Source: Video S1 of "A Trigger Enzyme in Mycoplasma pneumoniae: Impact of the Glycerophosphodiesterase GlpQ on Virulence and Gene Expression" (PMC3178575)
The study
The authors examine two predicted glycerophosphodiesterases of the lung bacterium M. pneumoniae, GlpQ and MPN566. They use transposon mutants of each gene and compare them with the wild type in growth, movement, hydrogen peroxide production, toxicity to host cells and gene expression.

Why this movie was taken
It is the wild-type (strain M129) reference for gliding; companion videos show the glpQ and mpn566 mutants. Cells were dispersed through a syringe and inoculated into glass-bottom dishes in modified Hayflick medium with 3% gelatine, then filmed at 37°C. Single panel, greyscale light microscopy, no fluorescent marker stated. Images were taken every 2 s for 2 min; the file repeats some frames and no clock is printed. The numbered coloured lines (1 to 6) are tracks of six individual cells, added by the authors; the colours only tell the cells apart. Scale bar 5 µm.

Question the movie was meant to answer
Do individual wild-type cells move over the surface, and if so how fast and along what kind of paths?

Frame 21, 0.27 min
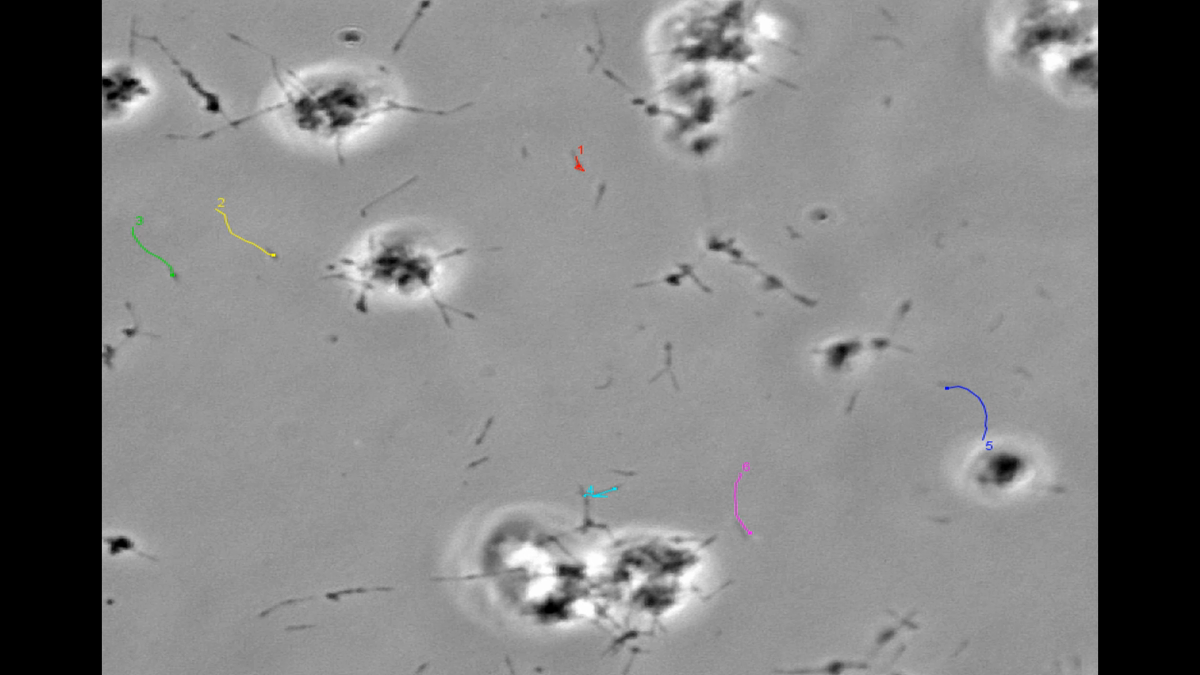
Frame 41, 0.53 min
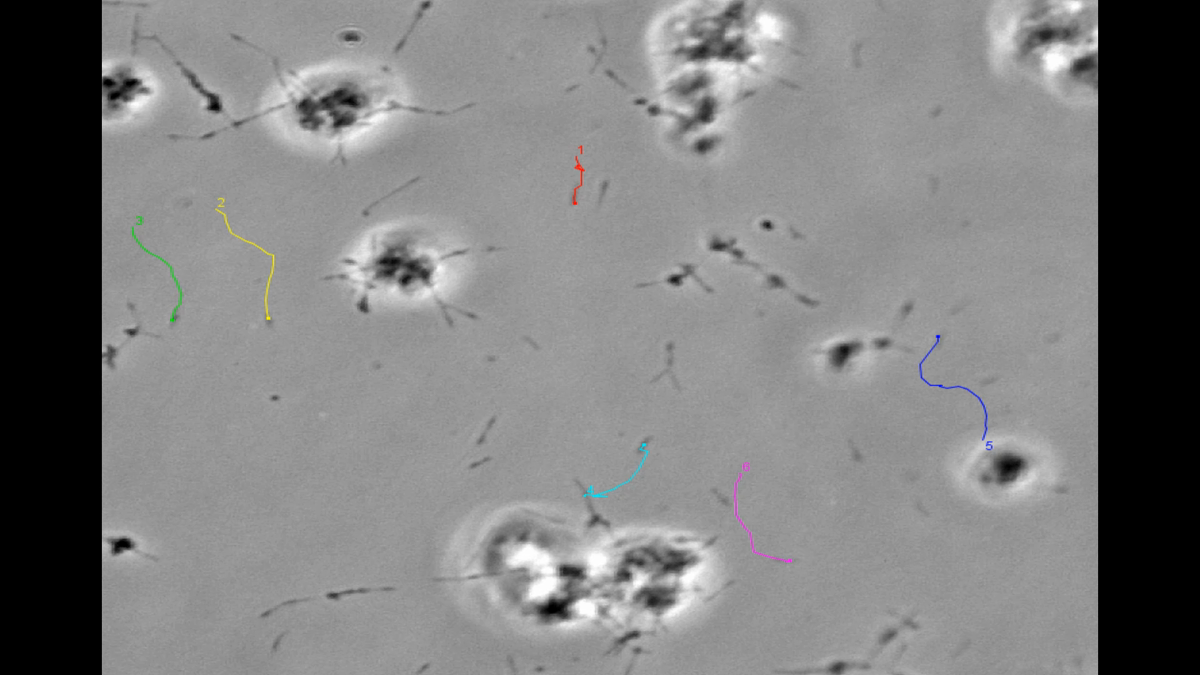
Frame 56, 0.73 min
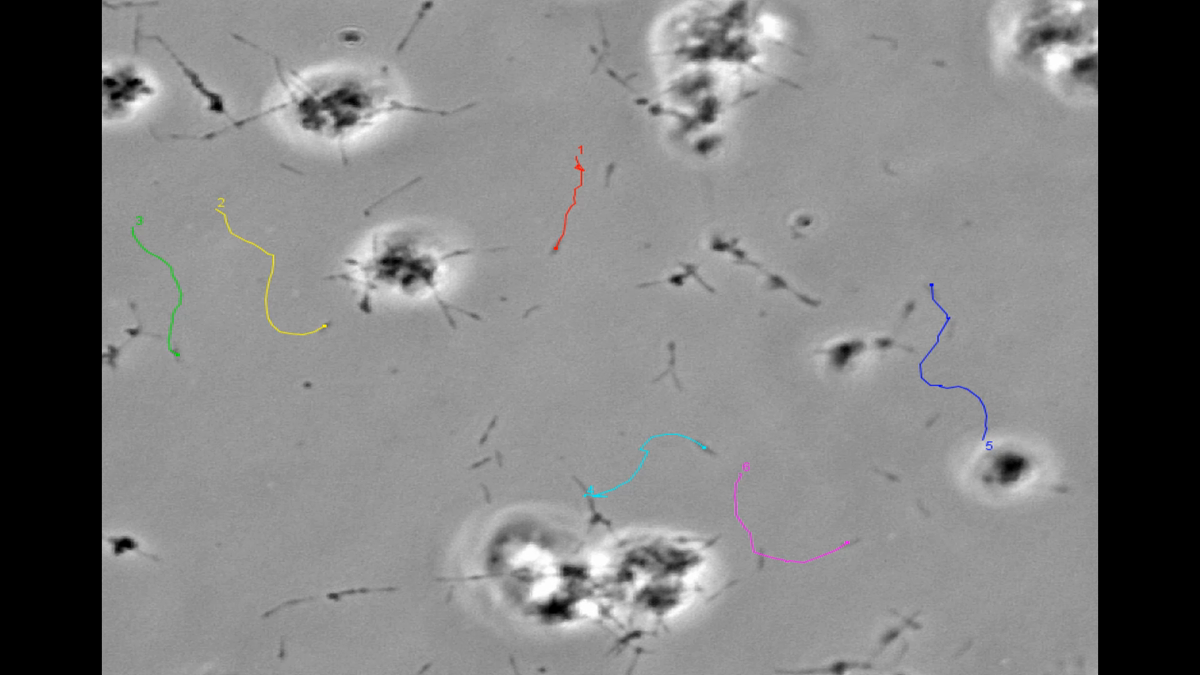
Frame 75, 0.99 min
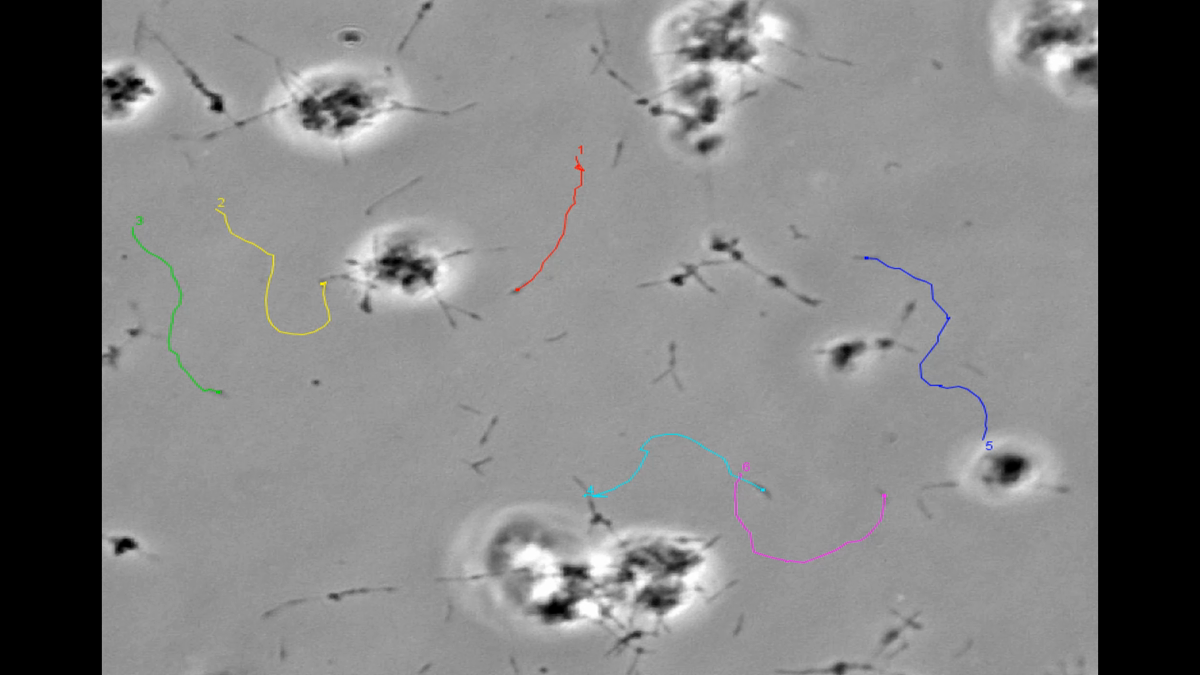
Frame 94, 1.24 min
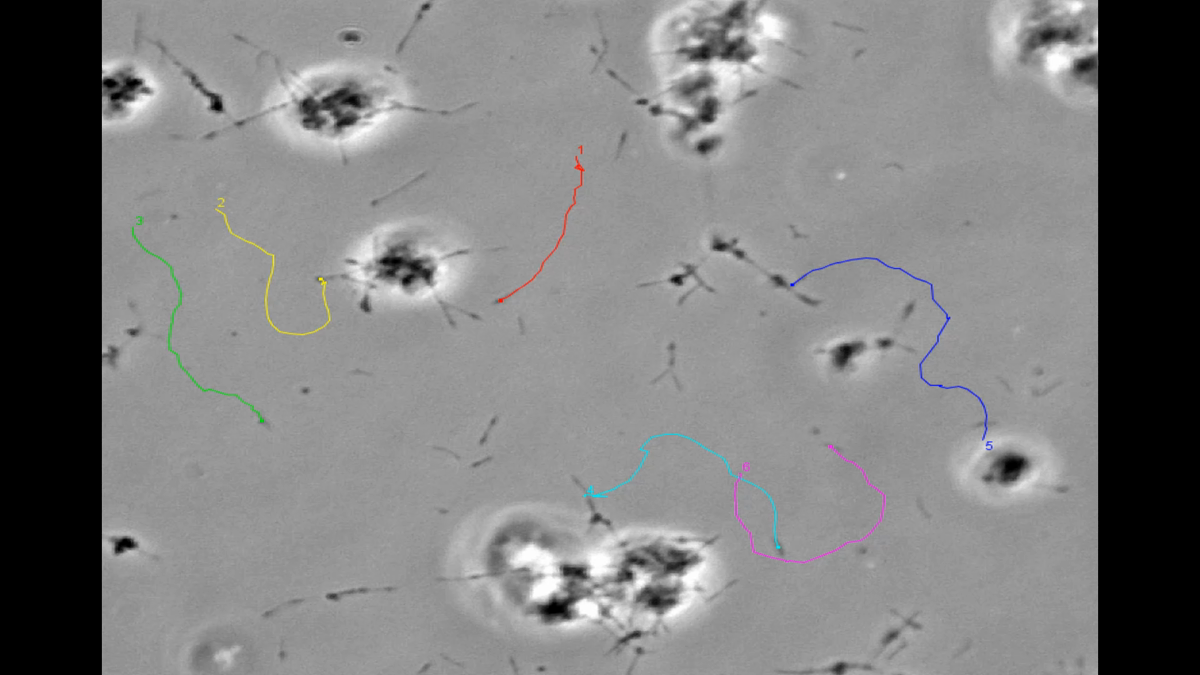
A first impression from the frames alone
An untracked cell circles in a tight loop about 3 µm across, retraces the same ground and then parks. Seen: the cell is almost still until about 0.23 min, curls sharply, then glides away. From about 0.63 to 1.4 min it turns up, right, down, left and up again, returning near its 0.68 min position at about 1.3 min. It stalls from about 1.6 min. The loop is much tighter than cell 6's (roughly 10 µm) and runs in the opposite sense. Known: gliding is led by one polar organelle. Inference: a strongly tilted organelle could steer it, or a rear foothold could act as a pivot. Reuse of its own trail is also possible. Earlier notes recorded only one turn of a cell here and missed the circuit. Identity rests on continuity between sampled frames.

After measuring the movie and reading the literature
A gliding Mycoplasma circles once, then stops
One untracked wild-type Mycoplasma pneumoniae cell glides once around a loop about 3 micrometres across, rejoins its own earlier path for about 4 micrometres and then stops; small loops also occur in 8 of 44 other motile track pieces counted, in both directions, so looping is ordinary gliding, while the rejoining remains unexplained.

What steers this cell cannot be tested here: neither the leading organelle nor any trail is visible. What can be tested is the path, and the first reader's account of it holds, for one cell and one event.

The file contains 61 different images, 2 s apart, and the cell was tracked in all of them. At the two stricter thresholds no other elongated object comes within 2.5 µm; at the loosest one noise interferes. It rests for 12 s, makes a counter-clockwise hairpin, runs left, pauses, and then turns clockwise round a loop about 3.1 µm across. The top of the loop, passed at 46 s, is passed again at 84 s, 0.1 µm away. From 64 to 88 s the cell lies 0.1-0.3 µm from its earlier path; it then leaves and rests from about 98 s.

Looping itself is common. Closed loops 1.5-2.8 µm across occur in 9 of 45 motile track pieces, this one included: 4 of 27 wild type, 4 of 15 glpQ and 1 of 3 mpn566, in both senses. Several are drawn by the authors' own lines, although the passages read describe no loops. Rests of at least 10 s are frequent too (11 of 22 longer wild-type tracks). The pieces are not all separate cells, and strains cannot be compared.

The rejoining of the earlier path is less easily dismissed. Continuing the cell's incoming heading with its own bending never kept to the path in 5000 trials; once aligned, 11% or 2% of trials did, depending on which stretch supplied the bending. Yet this was the only complete case in 27 encounters with earlier tracks, where real paths beat mirror images 7 to 5 with 15 ties. The cell was chosen for its loop, so the small chance values are not corrected for selection.

A fixed rear foothold is unlikely, since the rear moves throughout the loop. In sharp turns the rear swings more than the front, which suggests a tail swinging round a slower front, but bent bodies make end points rough. One constant tilt fits poorly with turns in both directions.

The nearest paper opened describes M. gallisepticum paths as mainly circles and bends with short rests. Ordinary gliding with changing curvature is therefore the best reading (inferred, about 80%). Only the rejoining is left as possibly new, at about one chance in ten.

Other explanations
(a) Following its own trail (about 10%): not excluded. For: it met its path at about 62 degrees and stayed on it (score 1.00, mirror 0.00); surrogates rarely match. Against: across 27 encounters of all tracks real beat mirrored 7 to 5 with 15 ties; for other cells' trails 5 to 4 (of 18), for own trails 2 to 1 (of 9). The test is weak, so it neither supports nor rules out a general effect.

(b) A fixed rear foothold as pivot (about 5%): the rear end moved at least 3 px in each moving step of the loop, so no point of the rear stayed fixed through it. Against my reading: front and rear do not always move alike. In sharp turns the rear swung more (image 31: front 8.5 px, rear 22.8; image 20: 9 and 16), and the rear lay up to 8 px (0.6 µm) off the earlier front path around images 27-28 and 31-33. That looks like a tail swinging round a slower front, the opposite of a rear pivot, but end points of bent bodies are rough. The first hairpin (images 6-10) and the final swing are unresolved.

(c) Tilted organelle: a constant tilt fits poorly because the turning sense reverses (about 3%); a changing tilt is compatible with the best reading and untested.

(d) Two cells or tracking error: very unlikely.

(e) Drift, focus, repeated frames: measured and too small to make the loop.

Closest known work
Nearest, opened: PMC4207318, M. gallisepticum. Gliding paths 'consisted mainly of circles and bends', with 60% of cells moving at any time, interrupted by short resting periods. Same: circles, bends, rests. Different: species; no rejoining of a track mentioned in the passages read. Left as new: only this one cell's rejoining of its own path, unproved as an effect.

PMC4833410 (opened), M. genitalium: 18% of wild-type motile cells show one or more short rests. It cites Burgos 2008 on gliding altered by terminal organelle curvature (title only, not read).

PMC4923136 (opened), M. pneumoniae review: glides always in the direction of the organelle.

PMC8498583 (opened), M. pneumoniae M129 trajectories and force; no loop analysis in the passages read.

PMC4669176 and PMC11984735 (opened): passages give nothing on looping paths.

PMC1236621: not available.

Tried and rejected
Trail following as a rule: pooled mirror test 7 to 5 with 15 ties, no support. Chance retrace from the cell's own curvature: surrogates match in 0% (incoming heading) or 2-11% (already aligned), so chance is not a comfortable explanation either. Fixed rear pivot: the rear moves throughout the loop. My earlier statement that front and rear move alike in every step was wrong and is withdrawn. Fixed handedness: both senses seen. Automated detection of untracked mpn566 cells failed. Loops of near-zero area (auto18, auto20, mpn566 green, one glpQ yellow) and a there-and-back shape (second mpn566 red) were not counted. The first identity check gave no output and was repeated. A search for trail following by gliding mycoplasmas found nothing relevant.

